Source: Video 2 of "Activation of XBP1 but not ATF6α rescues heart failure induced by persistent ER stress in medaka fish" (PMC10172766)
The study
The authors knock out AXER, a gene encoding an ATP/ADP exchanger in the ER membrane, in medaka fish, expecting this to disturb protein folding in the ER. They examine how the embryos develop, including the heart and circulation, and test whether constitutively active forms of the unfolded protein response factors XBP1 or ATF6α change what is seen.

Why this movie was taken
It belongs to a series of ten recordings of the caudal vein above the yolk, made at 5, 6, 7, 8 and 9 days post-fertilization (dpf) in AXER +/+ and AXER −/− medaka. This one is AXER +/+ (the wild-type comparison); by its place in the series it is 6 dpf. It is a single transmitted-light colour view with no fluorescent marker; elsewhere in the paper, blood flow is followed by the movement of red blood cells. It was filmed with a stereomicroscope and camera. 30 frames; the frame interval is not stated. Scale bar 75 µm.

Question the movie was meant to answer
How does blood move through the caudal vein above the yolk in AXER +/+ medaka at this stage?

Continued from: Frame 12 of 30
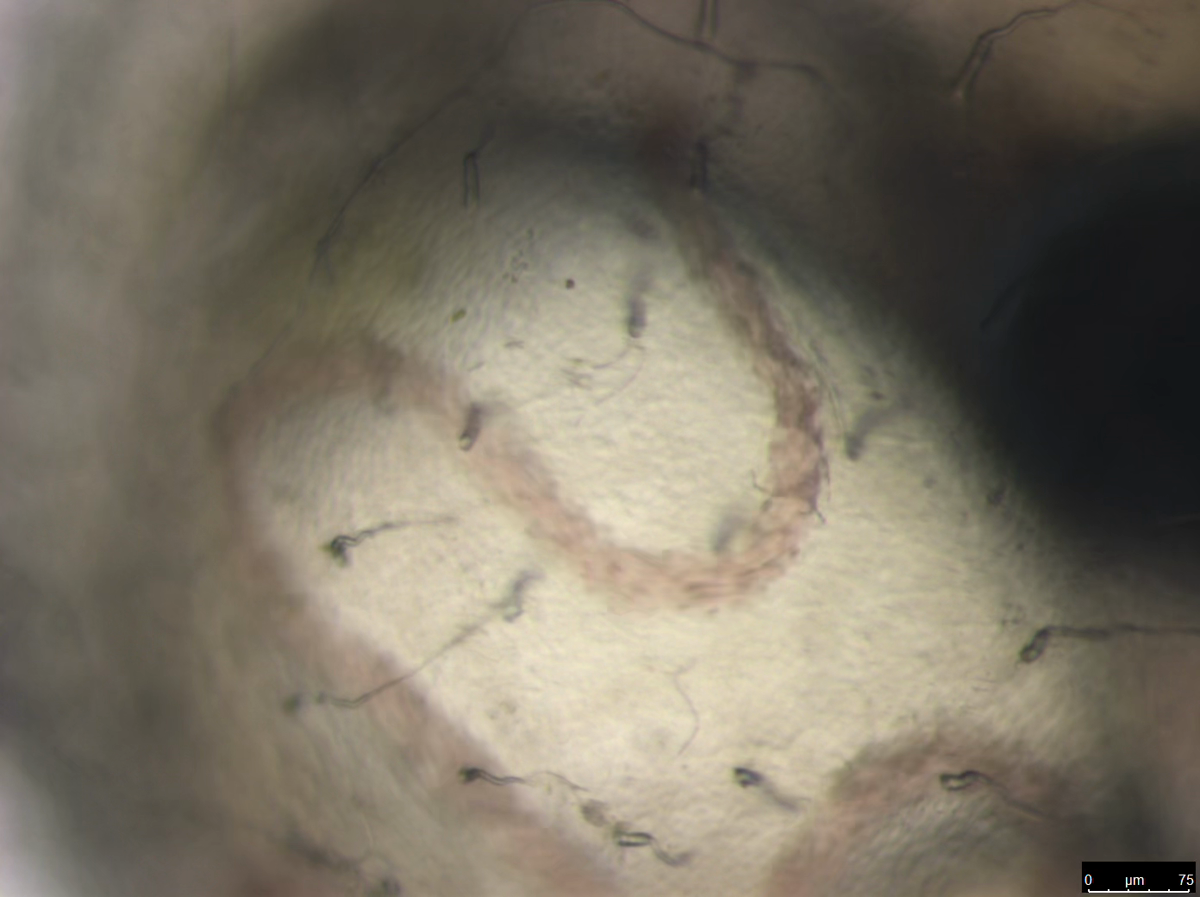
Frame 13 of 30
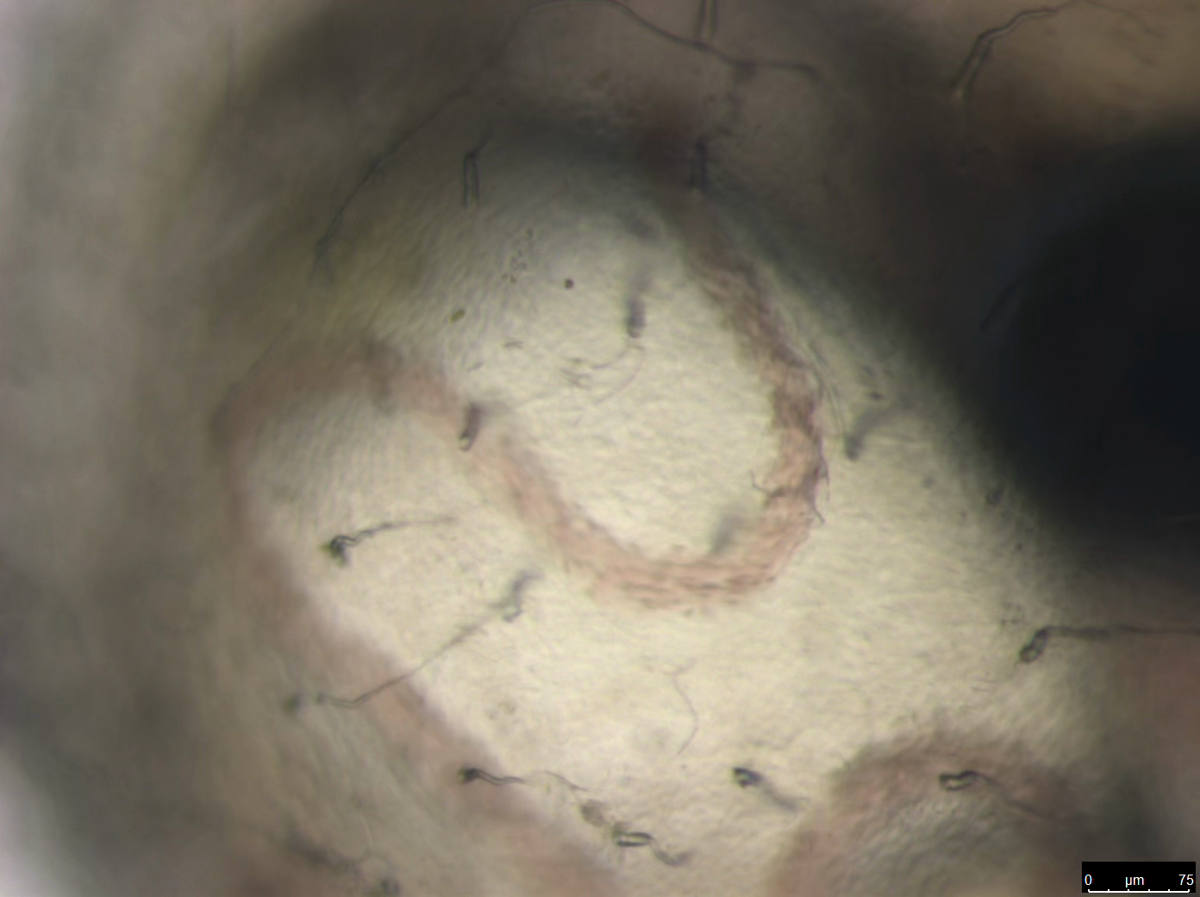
The blood-filled space below the eye is full again: its blurred reddish area deepens and spreads toward the neighbouring vein loop, four frames after frame 9, as frame 9 followed frame 5. The nearby chorionic villus and the dark eye edge have not moved, so repeated filling and emptying explains this better than a shift of the embryo. Because the yolk vein delivers its blood toward this point, an atrium or the inflow next to it is the most plausible identity, but a deep vein that swells with each beat is not excluded.

In the curved vein, red cells have advanced about 45 µm downstream, so they were still moving well while the space filled. Short dark flecks are clearer again around the bottom of the bend and in the limb nearest the eye, as at frames 5 and 9, so flow probably eases as the space reaches its fullest. This recurring pairing makes a beat-linked change in venous speed more likely, though packing and orientation still contribute.

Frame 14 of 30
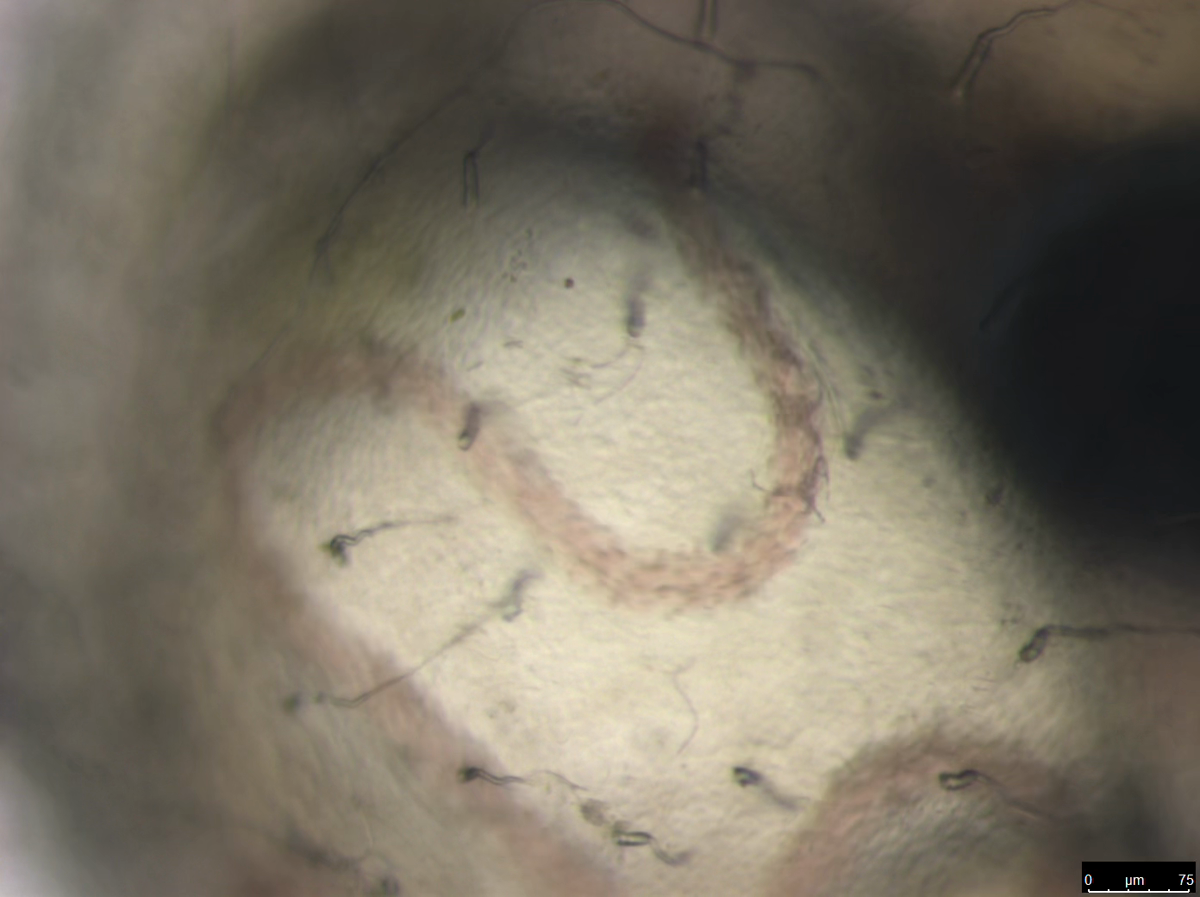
The blood-filled space below the eye has given up much of its red-cell content within a single interval: its deep reddish area is now paler and browner, while the chorionic villus beside it stays put. Every filling so far has been followed by this loss one frame later, so a chamber driven by the heartbeat is likely, most plausibly an atrium or the inflow next to it. A large vein swelling passively with each beat could look the same. With the frame interval unknown, and beats possibly missed between frames, the four-frame cycle does not give a heart rate.

In the curved vein, red cells have moved about 42 µm downstream, and the flecks around the bend remain nearly as distinct as at frame 13. There is thus no sign that venous flow quickens as the space empties; the slower phase probably spans the full state and the start of emptying. The vein remains open.

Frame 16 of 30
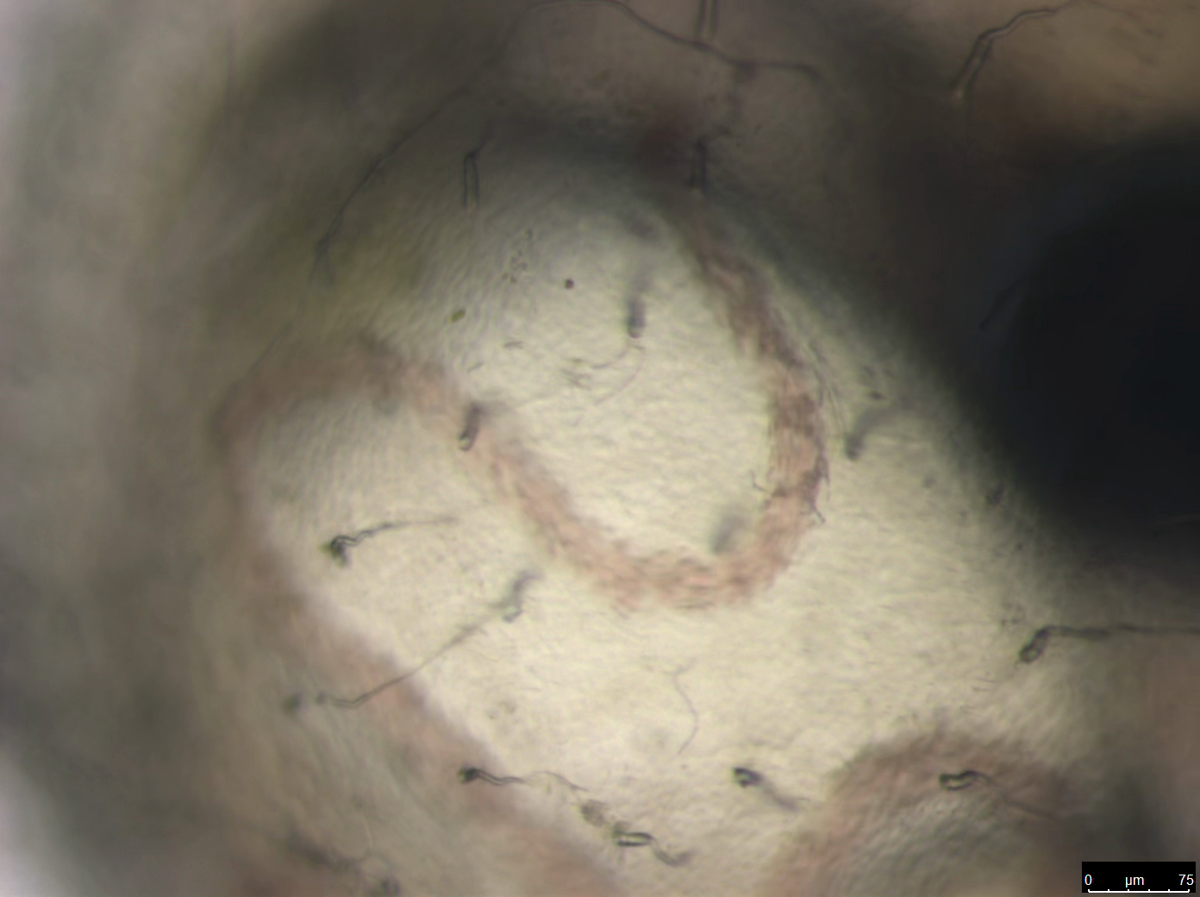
Red cells keep streaming downstream through the open vein, and they probably travelled faster during this exposure than at frame 14. In the limb nearest the eye, the mottled cell texture beside the wall-associated branches has drawn out into fine lines parallel to the vessel, and smoother streaks also follow the bottom of the bend. The branches remain sharp, so defocus is an unlikely cause, although cells aligning with the flow could lengthen the streaks too. Between frames the cells advance roughly 40 µm along the vein.

These streaks now run through the pale patch, supporting blood passing beneath or beside a fixed feature rather than a stagnant pocket. On the limb leading away from the eye, cells gather into uneven strands with paler plasma between them, and the column's edge looks ragged where packing is loose.

The blood-filled space below the eye was palest at frame 15 and has begun to redden again. Streaked cells therefore accompany early refilling, as at frames 8 and 12, fitting a relaxing atrium that draws blood in.

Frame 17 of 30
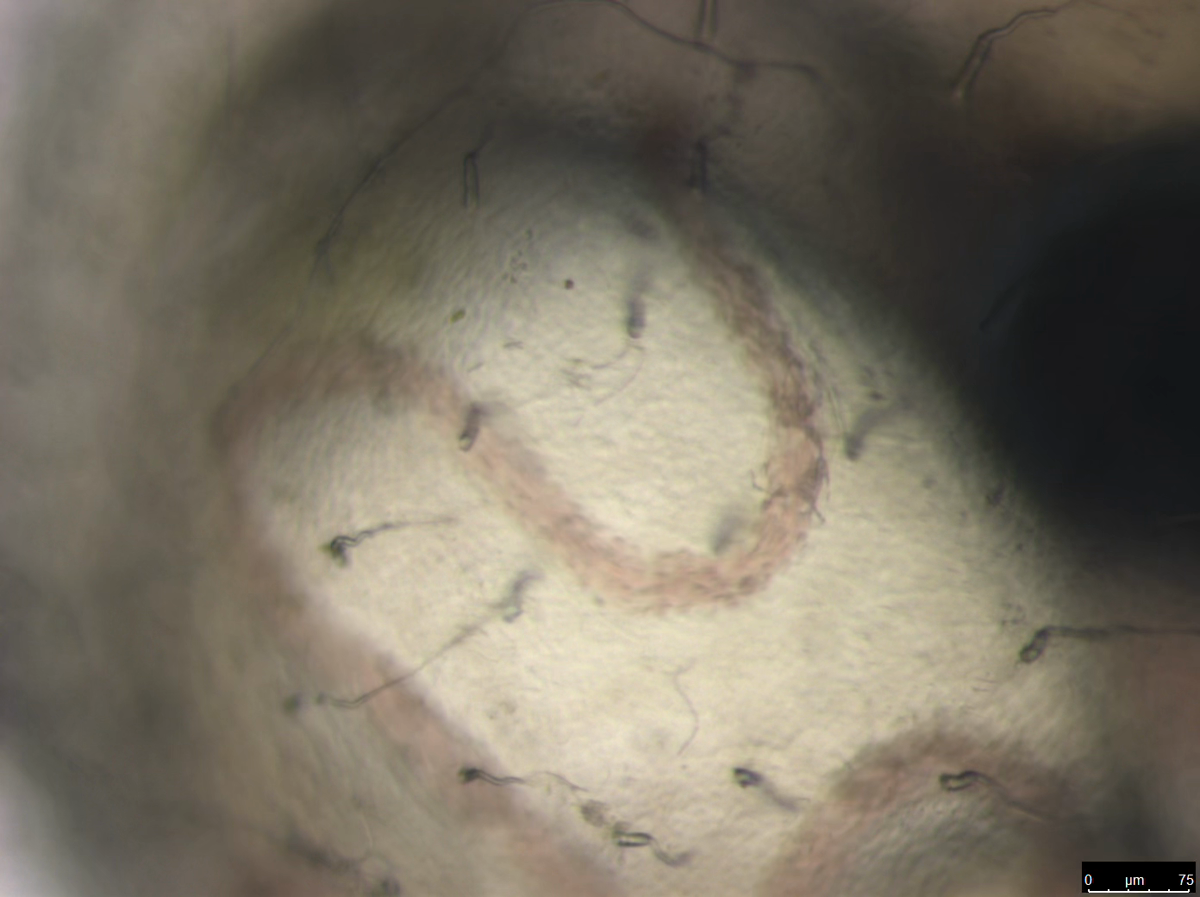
The blood-filled space below the eye is full once more: its reddish area is deeper and reaches further toward the chorionic villus, which has stayed put along with the eye edge. Full states at frames 1, 5, 9, 13 and 17 are evenly spaced, so a regular cycle driven by the heartbeat is much more likely than chance changes in packing. An atrium or its inflow remains the best guess, though a large vein pulsing with the heart would keep the same rhythm. Four frames may span one beat or several, so the true rate stays unknown.

In the curved vein, red cells made one of their longest steps, about 60 µm downstream, as the space filled. By the time of the exposure the fine lines beside the wall-associated branches have given way to a mottled column, with short flecks around the bend, and the pale patch stands out again. Flow therefore probably runs fast during refilling and eases as the space becomes full. The vein remains open and filled, so any slowing is not a blockage.

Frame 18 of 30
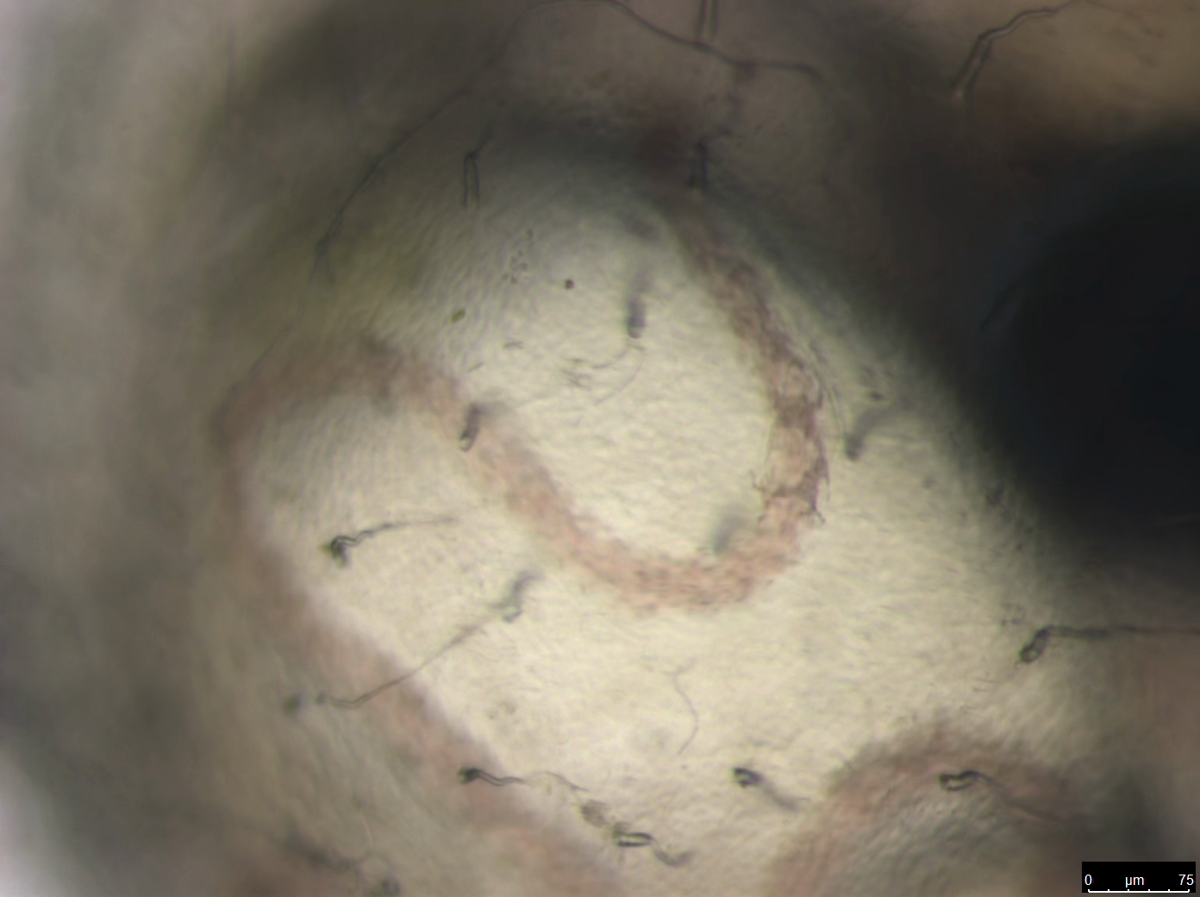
The blood-filled space below the eye is emptying again: its reddish area is paler and browner one frame after filling, as at frame 14, while the neighbouring villus and eye edge hold still. This repeat supports a heartbeat-driven cycle, although an atrium and a pulsing vein remain indistinguishable.

Red cells in the curved vein advance only about 36 µm downstream, much less than during the refilling just before, and short flecks remain distinct around the bottom of the bend. Step length and texture thus agree that venous flow is slower while the space empties, perhaps because a contracting atrium briefly accepts less blood.

Cells are packed more loosely beside the pale patch, exposing a dark outline that continues above, alongside and below it. The patch is therefore probably a window between arms of a pigment cell spread over the vein. On the limb leading away from the eye, cells form a denser, ragged-edged group, fitting uneven delivery through an open vessel.

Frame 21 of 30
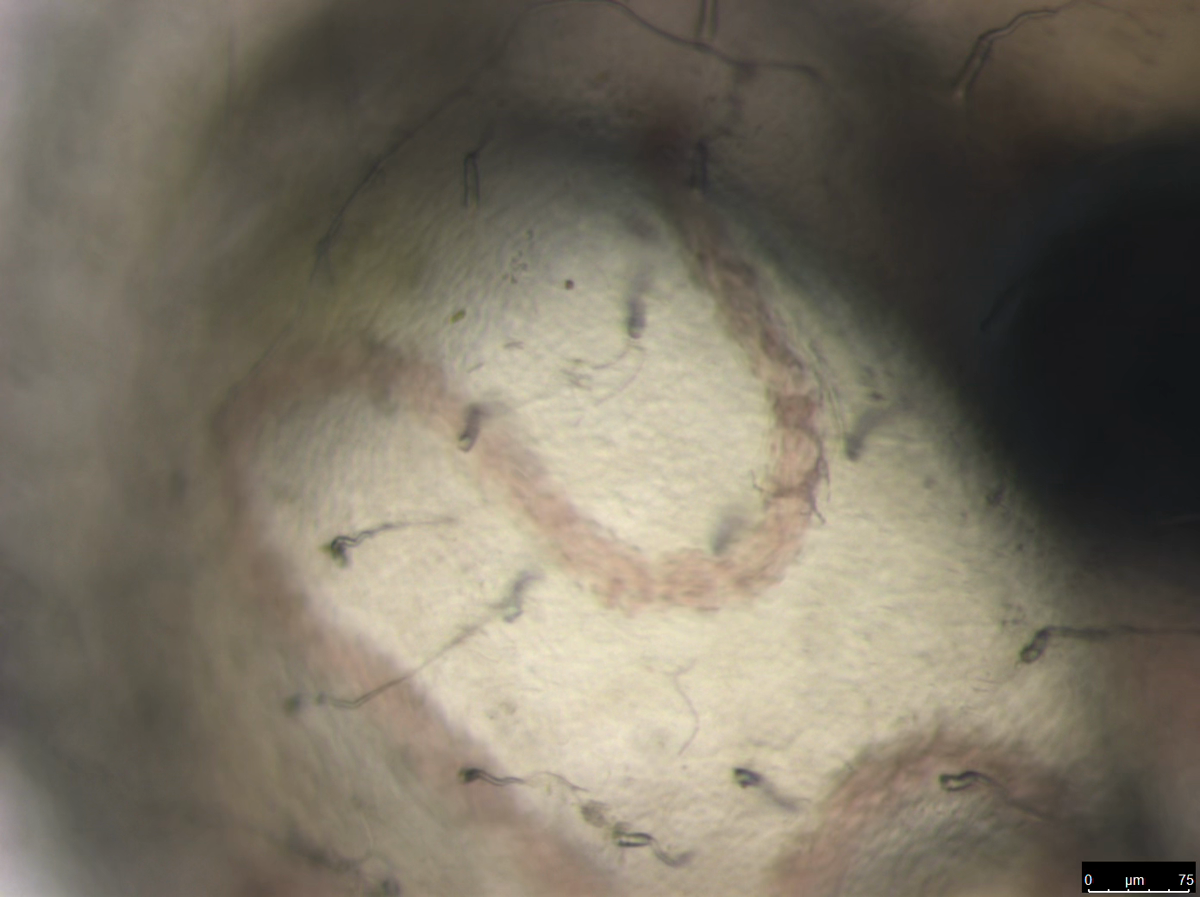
The blood-filled space below the eye is full exactly on schedule: pale and brownish at frame 18, palest at frame 19, it reddens through frame 20 and is deepest at frame 21, with the chorionic villus and eye edge unmoved. Full states at frames 1, 5, 9, 13, 17 and 21 make a heartbeat-driven cycle very likely, although beats missed between frames could still hide the true rate.

Red cells in the curved vein stay as distinct flecks at frame 19, draw into long streaks along the bend at frame 20, then blend into a lumpier column at frame 21. They advance by about 40 to 45 µm in each of these intervals, always toward the limb leading away from the eye. Streaks also marked the refilling at frames 8, 12 and 16, so flow probably quickens as the space refills and eases when it is full, as expected if a relaxing atrium draws in venous blood.

The pale patch, now rounded and framed by dark arms, further supports a window in a pigment cell.

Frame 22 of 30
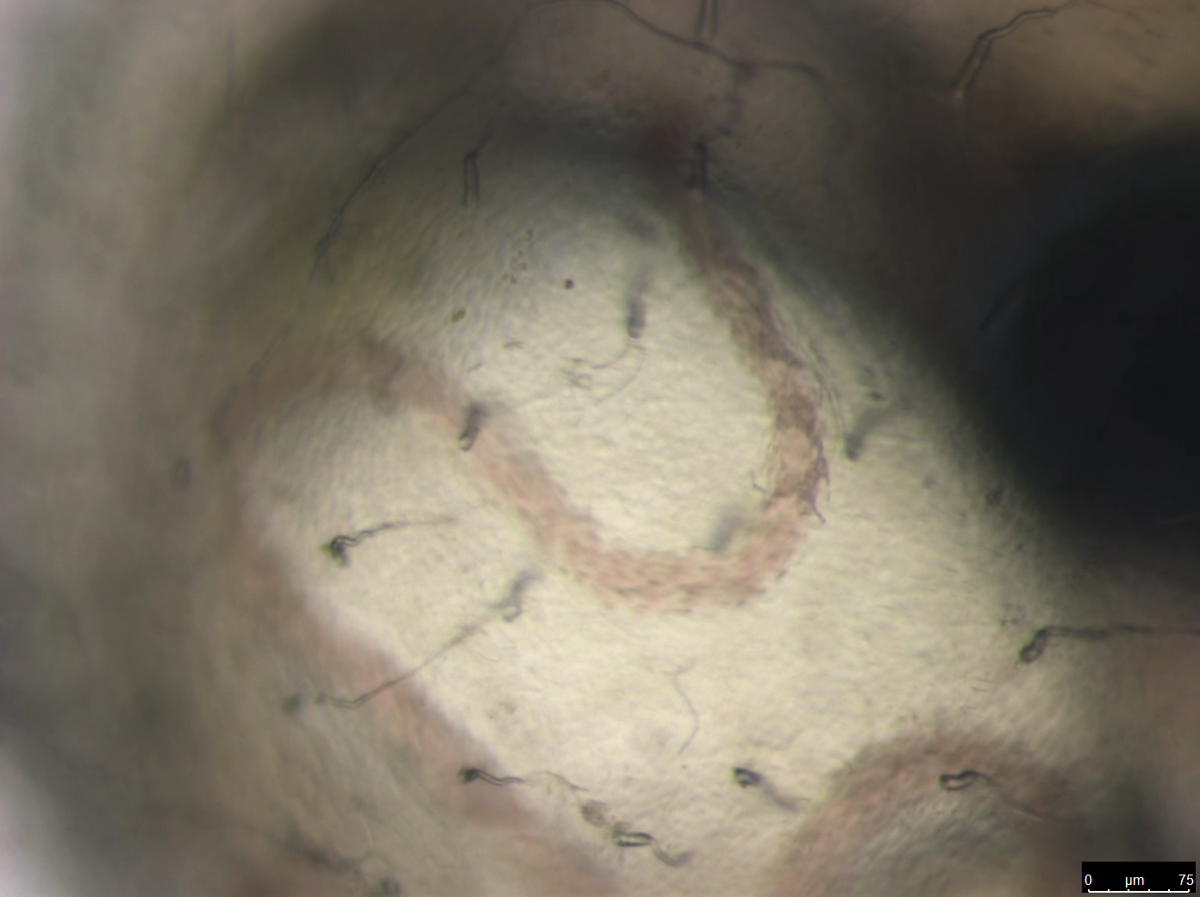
Red cells keep passing downstream through the open vein as the blood-filled space below the eye empties again: its deep reddish area has turned paler and browner one frame after filling, as at frames 10, 14 and 18. Loss of red-cell content straight after each filling supports a heartbeat-driven cycle, in an atrium or a vein pulsing with it.

The cell pattern advances only about 37 µm, as in the emptying step from frame 17 to frame 18, so venous flow is probably slower in this phase. Around the bottom of the bend the lumpy column has separated into short flecks lying along the curve. Texture is not a pure gauge of speed, because cells in the upper limb nearest the eye look drawn out into fine lines at the same moment, probably through their alignment with the vessel.

The pale patch has lost some of its rounded outline as darker cell material passes across its edge, but its position and the arms framing it have not changed.

